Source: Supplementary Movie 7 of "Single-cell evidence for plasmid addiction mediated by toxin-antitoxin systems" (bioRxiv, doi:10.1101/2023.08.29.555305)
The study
The authors built a system to remove a plasmid on demand. Arabinose switches on the I-SceI enzyme, which is meant to cut a mini-F plasmid carrying its target site. They use it to follow single cells whose plasmid carries different toxin-antitoxin systems.

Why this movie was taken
It belongs to a set comparing several systems. The printed label is higBA, from plasmid Rts1, whose toxin cleaves messenger RNA at the ribosome. E. coli (MG1655 background, strain FN053) grow in a microfluidic chip perfused with medium containing arabinose and chloramphenicol from time 0. Phase contrast is grey; green is SopB-mNeongreen, which marks the plasmid as foci; red is HU-mCherry, which marks the chromosome. The strain also carries an SOS (DNA damage response) reporter, sulA-bfp, shown in a fire colour scale in the paper's figure; whether it is displayed here is unsure. Two panels side by side appear to be two fields of the same experiment. One frame every 15 min, clock 0 to 16 h. The scale bar length is not given.

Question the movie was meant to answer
What happens to the plasmid signal, growth, division and appearance of cells carrying a higBA plasmid during arabinose treatment?

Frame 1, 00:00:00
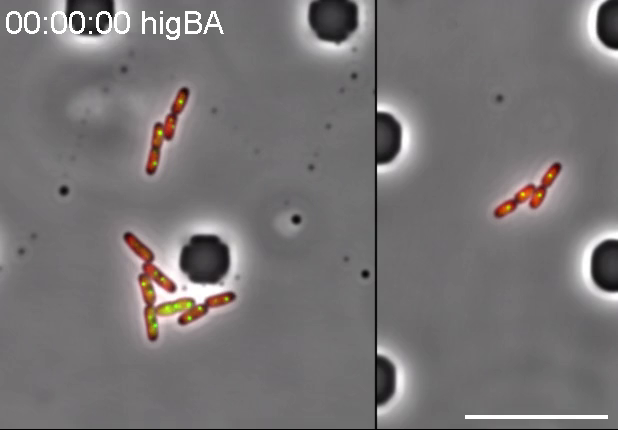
The system is a set of small E. coli microcolonies carrying a mini-F plasmid, which normally persists at about one or two copies per chromosome. SopB binds the plasmid's centromere and gathers into a partition complex, and SopA uses the nucleoid as a scaffold to move sister plasmids apart before division. The plasmid also encodes HigB, a ribosome-dependent mRNase, and its antitoxin HigA. While the genes are present, fresh HigA keeps HigB bound. Antitoxins are generally less stable than their toxins, so losing the plasmid should let HigB escape, slow translation and hold back growth. Arabinose now tests this: I-SceI should cut the plasmid, and the linear DNA would probably be degraded by RecBCD.

At time 0 the cells still look like a healthy, plasmid-bearing population. They are short rods of similar length, several joined end to end as recently divided sisters, and HU-mCherry fills most of each cell. Most carry one or two compact SopB foci, so plasmids are present and partition complexes are assembled. The cells already differ: one beside the pillar has several foci and a high diffuse SopB level, probably from higher expression or copy number, while one at the edge of that cluster has no distinct focus. That cell may already lack the plasmid, or its focus may be faint or out of focus.

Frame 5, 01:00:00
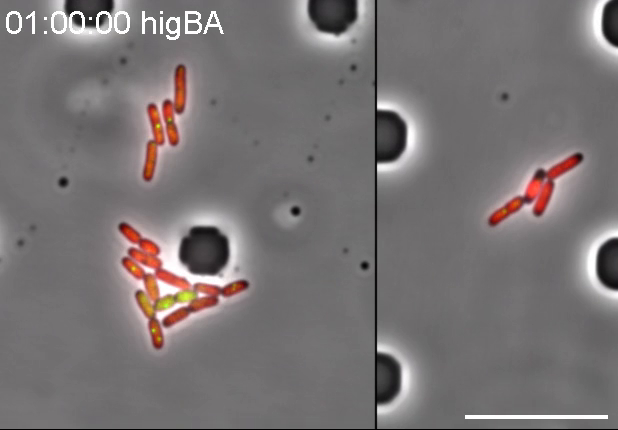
The cells are now losing their plasmids, and faster than growth could dilute them. In the second field most SopB foci vanish within the first half hour. Beside the pillar, a dividing cell still shows four foci at 30 minutes, and both daughters are clear by 45. Such abrupt, joint loss, with foci staying absent afterward, fits I-SceI cutting every copy and RecBCD degrading the linear DNA; failed partition would leave a focus in one sister. Diffuse SopB persists in several focus-free cells, probably protein released from dismantled partition complexes. Timing varies: a minority still hold a focus at one hour, perhaps from uneven arabinose uptake or I-SceI expression.

Growth continues after loss. Rods lengthen and several in the pillar cluster have divided, so HigB has not visibly arrested them; inherited HigA probably still restrains it. One cell in the second field looks broad, with HU withdrawn from one pole, an early hint of stress whose cause is unclear.

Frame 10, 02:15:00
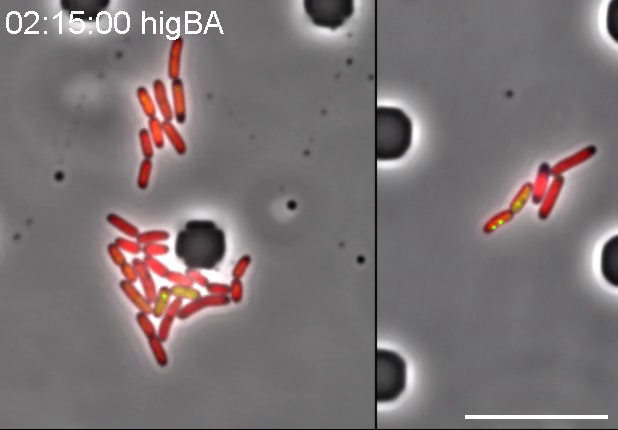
Plasmid loss is spreading to the slower cells, and growth is starting to diverge between lineages. In the upper cluster of the first field, one cell shows two bright SopB foci at 1:30 that disperse by 1:45, and another keeps foci until 2:00 before they fade. Beside the pillar, a cell with two well-separated foci at 1:15 loses both by 1:30, so partition had worked and destruction still fits better. Weak foci can brighten again, so one focus-free frame does not prove loss. The smaller of the two SopB-bright pillar cells still holds foci around 2:00, making it another late holder.

The upper cluster divides from four cells to eight, so HigB is not yet arresting these late losers. In the second field, three early losers lengthen only modestly and do not divide, while their neighbour, which still had foci, does. That is what slow release of HigB from decaying HigA would predict, but three cells cannot exclude ordinary variation or damage. Growth as a whole is already lagging: cell-covered area rises about 1.4-fold from 1:00 to 2:00, against about 1.8-fold in the companion empty-vector movie, whose cells are cured even faster. The neighbour's daughters gain SopB signal, and the outer one clearly has several foci, so its plasmids are still uncut.

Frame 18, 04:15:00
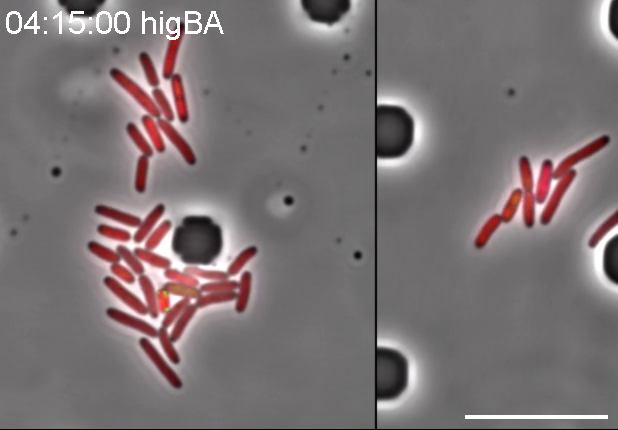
Most plasmid-free cells are now still adding mass but dividing rarely. The upper cluster, which had just doubled, goes only from eight cells to nine in two hours, and one of its rods roughly doubles in length without dividing. Beside the pillar, a few long rods split while most neighbours only lengthen. In the second field, two early losers elongate and the broad one barely grows. Cell-covered area rises about 1.4-fold from 2:00 to 4:00, against about threefold in the empty-vector companion movie, where cured cells keep dividing. If both ran in the same medium, neither curing nor chloramphenicol alone explains the slowing, and HigB cleaving mRNA as HigA decays fits best; a related plasmid HigB also inhibits growth and elongates E. coli (PMC8265657). HU-mCherry dims in most cells, consistent with reduced synthesis or with bleaching.

The last clear holder in the second field keeps its foci until 3:30, but they fade as it divides by 3:45. Its sister divides too, again showing late losers still cycling. The broad cell builds up an extra signal that levels off by about 3:00. It is displayed like the SOS signal in the companion ccdAB movie, so it is probably sulA-BFP; its neighbours lack it, so DNA damage is not general.

One pillar cell turns abnormal by 3:00: it shrinks, HU brightens and SopB collects at its ends. Failed partition or protein aggregation in a dying cell is likelier than healthy plasmid retention.

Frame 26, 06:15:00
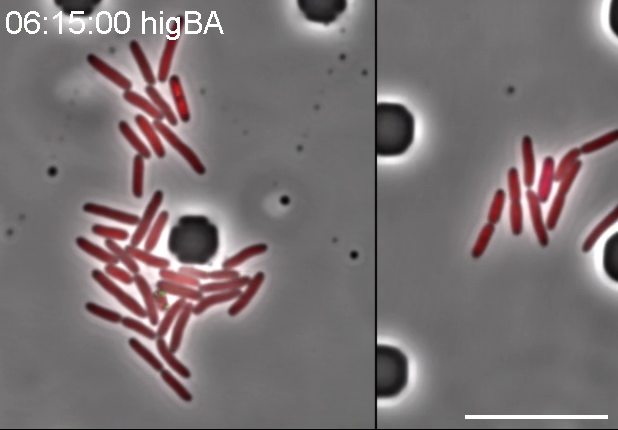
The population is now essentially cured of plasmid and grows slowly, with some cells near arrest. The last diffuse SopB fades, probably by dilution or turnover without new synthesis, and spots persist only in the shrunken pillar cell. Its HU falls faster than its neighbours', which supports aggregates in a dying cell rather than retained plasmid.

In two hours the upper cluster goes only from nine cells to ten, as one long rod divides. One HU-bright cell there barely lengthens. Beside the pillar, two long rods divide around 6:00, so division is delayed rather than abolished. Cured empty-vector cells in the companion movie roughly triple their covered area over the same two hours, against less than a fifth more here, so the slowdown goes with higBA rather than with curing itself.

In the second field, both daughters of the last plasmid holder divide, while its sister's daughters only lengthen. That fits a countdown of HigA decay starting at loss, but one early loser also divides by 5:00, so timing of loss is not everything. The broad cell hardly grows and keeps its probable sulA-BFP signal. No other cell shows it, so an SOS block to division cannot account for the general slowing.

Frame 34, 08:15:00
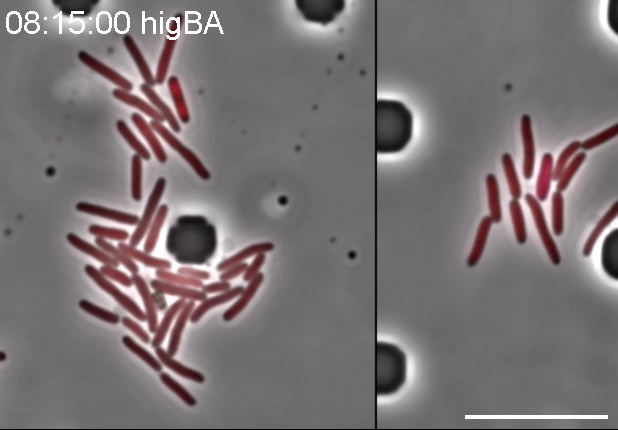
The plasmid-free population is sliding further toward arrest, and the first rod now loses envelope integrity. At the edge of the pillar group, one of two sister rods abruptly loses phase density between 7:45 and 8:00, and a rounded grey body appears at its pole by 8:15, while its sister stays dense. Its HU-mCherry is unchanged, so soluble cytoplasm probably leaked while DNA-bound protein stayed; the grey body looks like a membrane bleb.

Elsewhere cells still add mass, but too slowly to divide often. The upper cluster stays at ten cells for two hours, with most rods lengthening only modestly and the HU-bright one scarcely at all. Arrest is incomplete, since a long rod divides around 7:00 both beside the pillar and next to the broad cell. The cells mostly stay narrow and only moderately long, so growth itself appears limited. That fits weak translation, as HigB cleaving mRNA would give, better than a division-only block such as SOS filamentation.

Lineages still differ. In the second field, descendants of the last plasmid holder lengthen noticeably, while the broad cell hardly grows. Its extra signal persists, but a stable reporter in a non-dividing cell would barely dilute, so this need not mean ongoing damage. The shrunken pillar cell loses its remaining HU and fades to a granular remnant, strengthening the case that it has died.

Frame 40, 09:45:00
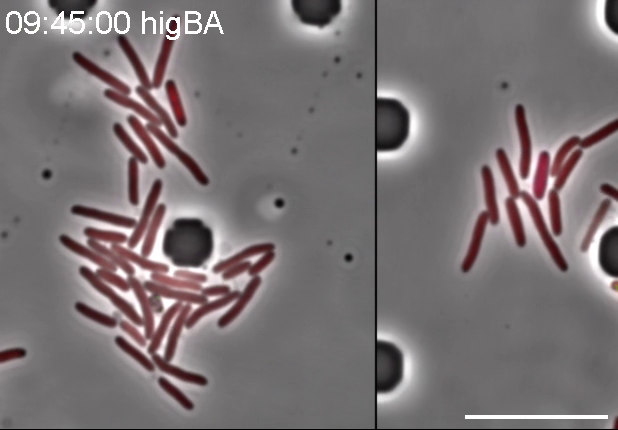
Growth has now slowed nearly to arrest in much of the first field. The upper cluster stays at ten cells; its long rod lengthens only slightly, the HU-bright cell not measurably, and I see no clear division beside the pillar. The arrest is not uniform: in the second field, several rods, including descendants of the last plasmid holder, lengthen by roughly a sixth to a fifth in 90 minutes without dividing, while the broad cell does not grow and keeps its extra signal.

Most rods keep their shape and phase density and look bacteriostatic, with protein synthesis probably too weak to reach division size. The cured empty-vector cells of the companion movie have crowded their field by this time, so this arrest goes with higBA; chloramphenicol would remain a rival only if the two media differed.

Envelope trouble is present but rare. The rod that paled at the edge of the pillar group becomes paler still, yet holds its HU and the grey body at its pole, and a second small grey body appears where two lower rods meet. One cell by the second field's edge pillar turns paler, probably losing contents, though the pillar's halo makes this less certain. A spot with SopB-like signal enters nearby, too partial to call retained plasmid.

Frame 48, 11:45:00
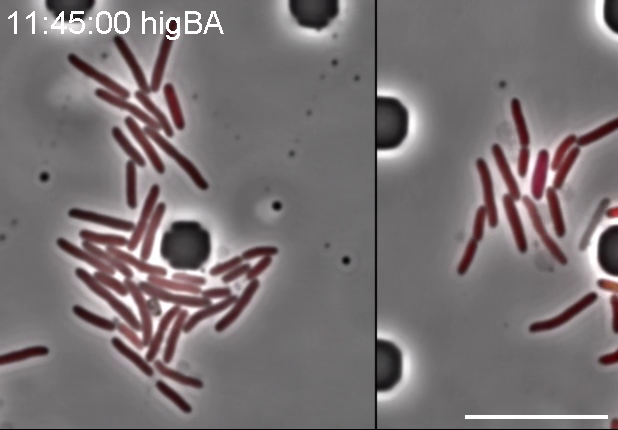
More stressed cells are now losing envelope integrity, while others still divide. In the second field, one long rod keeps its density and HU until 11:00, then turns pale and slightly thinner by 11:30 while keeping its outline. At the same time, the curved rod at the bottom of the first-field group pales abruptly, between 11:15 and 11:30, with a rounded grey body beside it. Both suggest leakage of cytoplasm through a damaged envelope rather than explosive lysis. Faint grey material lies beside the long rod from about 10:30, before it pales, and later beside several neighbours. Rounded and staying put, it looks like membrane blebs, so envelope change probably precedes the leak. The pale cell by the edge pillar loses its remaining HU, making death likely there too.

Failing synthesis of envelope proteins could explain this, but arrest alone does not: in the companion vapBC movie, arrested cells keep their density and show no such bodies. Something more specific to HigB is likely, though its target is unknown.

Division continues at a low rate: two second-field rods divide by 10:45, one at about 1.7 to 1, and a curved rod beside the first-field pillar also appears to split. The upper cluster stays at ten. The SopB-like spot proves to be a brightly, diffusely labelled cell whose signal then fades, so plasmid retention remains unproven.

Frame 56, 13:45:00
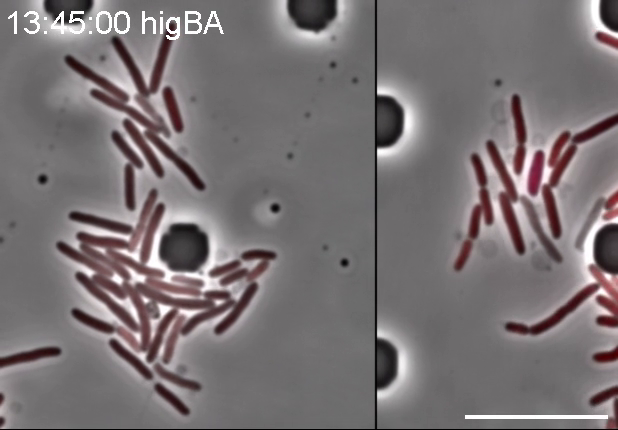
Envelope failure is spreading cell by cell in both fields, while a few cells still complete division. In the second field, the leaking rod loses nearly all its HU-mCherry over about 90 minutes but keeps its outline, ending as a grey ghost. The peptidoglycan wall therefore probably still holds its shape while contents escape or are degraded. Below the first-field pillar, another rod pales between 12:15 and 12:45 but keeps most of its HU. In the upper cluster, the rod beside the HU-bright cell pales from about 13:00. The lowest rod of the second-field cluster loses phase density between 13:30 and 13:45, with its HU still present. Each drop is abrupt, and each cell fails at its own time.

The grey material stays beside second-field cells and looks rounded, favouring membrane blebs or vesicles over drifting debris.

Two second-field rods divide. A resident divides near its middle around 12:45, with little net growth. A long rod that entered from outside at 10:30 keeps lengthening and divides by 13:30 at about one to four, suggesting an off-centre septum; its plasmid history is unknown. The broad cell keeps its shape and extra signal without growing. The leaking rods show no such signal, so their failure does not need an SOS response.

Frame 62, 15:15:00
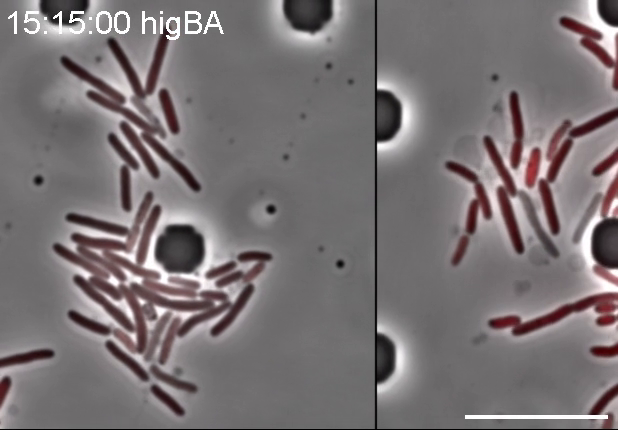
The broad second-field cell, long arrested but intact, has now lost its permeability barrier. Its extra signal disappears between 14:45 and 15:00, as the cell pales slightly and narrows. HU-mCherry stays, but becomes uneven. A sudden leak fits best: a small soluble protein such as the suspected sulA-BFP would escape, while DNA-bound HU is held back. Narrowing probably reflects lost turgor. Slow dilution or proteolysis could not easily act this fast, and bleaching would not also lower phase density.

Other cells follow separately: another rod below the first-field pillar pales between 14:00 and 14:15 and then loses HU steadily, and one rod of the neighbouring second-field pair turns pale and granular by 15:15. The lowest second-field rod stays pale while its HU fades slowly. Earlier ghosts keep their outlines. Some rounded grey material stays put, but clumps below the second-field cluster shift position, so part of it is loose, perhaps shed vesicles.

The upper cluster remains arrested. In contrast, the long daughter of the rod that had entered below the second-field cluster splits again by about 14:45, so that lineage is still cycling. One second-field rod pivots sharply about its junction with its sister, probably a mechanical separation rather than growth. The trigger for the leaks remains unresolved.

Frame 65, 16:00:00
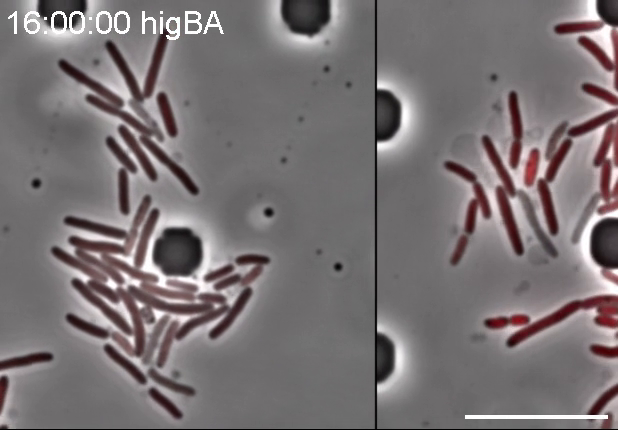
The movie ends with cells in three states: near-arrest, death, or active cycling. The pale rod of the second-field pair loses nearly all its HU-mCherry within 45 minutes and becomes a grey, textured ghost, confirming envelope failure. The broad cell still holds uneven HU an hour after its abrupt leak, which supports early escape of small soluble contents while DNA-bound protein lingers. The lowest rod of that cluster, pale since 13:45, stays at low density while its HU dims further, so it has probably leaked too.

Below this cluster, the short daughter of the unequal division at 13:30 has nearly doubled in length; it constricts by 15:45 and forms two cells by 16:00, each with its own HU-marked nucleoid. The long rod beside it also appears to lengthen. A cycle of about two and a half hours means translation, chromosome segregation and septation all work in this lineage, but it entered from outside, so it may never have been exposed to free HigB.

The upper cluster stays arrested, and no SopB foci return. Curing thus came early, before slow, uneven growth failure and delayed, one-by-one leakage. HigB released from HigA explains this best, since cured empty-vector cells in the companion movie keep multiplying; identical media are assumed, and the link to envelope damage is unknown.

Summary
While the plasmid persists, SopB assembles on its centromere and newly made HigA keeps HigB bound. Arabinose should induce I-SceI to cut the plasmid, and RecBCD would probably degrade the linear DNA. HigA supply then stops, so surviving HigB could cleave mRNA and starve cells of new protein.

At time 0, most cells are short rods with compact SopB foci. Many lose all foci within an hour, and most slower cells by about 2:15; the last clear holder loses its own between 3:30 and 4:15. Cells first keep growing and dividing: the upper cluster goes from four cells to eight by 2:15. It then reaches only nine by 4:15 and ten by 6:15, and stays at ten. HU-mCherry dims gradually in most cells, which could be reduced synthesis or bleaching. One shrunken cell beside the pillar dies by about 8:15. From 8:00, and more often from 11:30, about ten scattered rods abruptly pale but keep their outline. Rounded bodies like membrane blebs appear beside several cells. A minority of cells still divide, one as late as 16:00.

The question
The movie answers the descriptive question clearly and, with its companions, much of the causal one. Plasmid foci disappear early (0:00 to 4:15) and do not convincingly return. Growth and division continue at first, then slow unevenly (2:15 to 9:45) without stopping everywhere. Most cells remain narrow, moderately long rods without strong filamentation; some lose density, form blebs and later lose HU-mCherry (8:15, 11:45, 13:45, 16:00).

In the empty-vector companion, foci vanish at least as fast, yet covered area keeps growing about threefold every two hours and cells crowd the field by 7:45. If the medium was the same, neither curing, I-SceI cutting nor chloramphenicol explains the arrest, and delayed HigB release fits best. The SOS-like signal appears clearly in only one broad cell here, against most cells in the ccdAB companion, so general DNA damage is unlikely. The movie does not show HigA, HigB or translation directly. The few lineages, and cells entering from outside, limit estimates of survival.

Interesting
First, leakage seems to come in steps. The broad cell loses its extra signal between 14:45 and 15:00 but keeps uneven HU for an hour, and the first rod to pale (8:00) keeps its HU for at least three hours. Other rods lose HU within about 90 minutes. Small soluble proteins may leak before DNA-bound ones. I am confident of the leak; that the signal is sulA-BFP is probable. A membrane-impermeant DNA dye with separate channels would test both.

Second, blebs and ghosts are not a simple result of arrest: vapBC cells in a companion movie stop growing yet keep their density to 16:00. HigB may deplete messages for envelope proteins, but this is speculative. Membrane dye and outer-membrane protein reporters, compared between the two toxins, would test it.

Third, late plasmid losers in the second field divide more than early losers, as a countdown of HigA decay from plasmid loss would predict. Confidence is low: there are few lineages and one exception. In contrast, one rod that entered from outside divides at about one to four by 13:30, and its short daughter divides again by 16:00. It has clearly escaped arrest, but its plasmid history is unseen. Following many lineages from focus loss, with HigA levels measured, would test both.

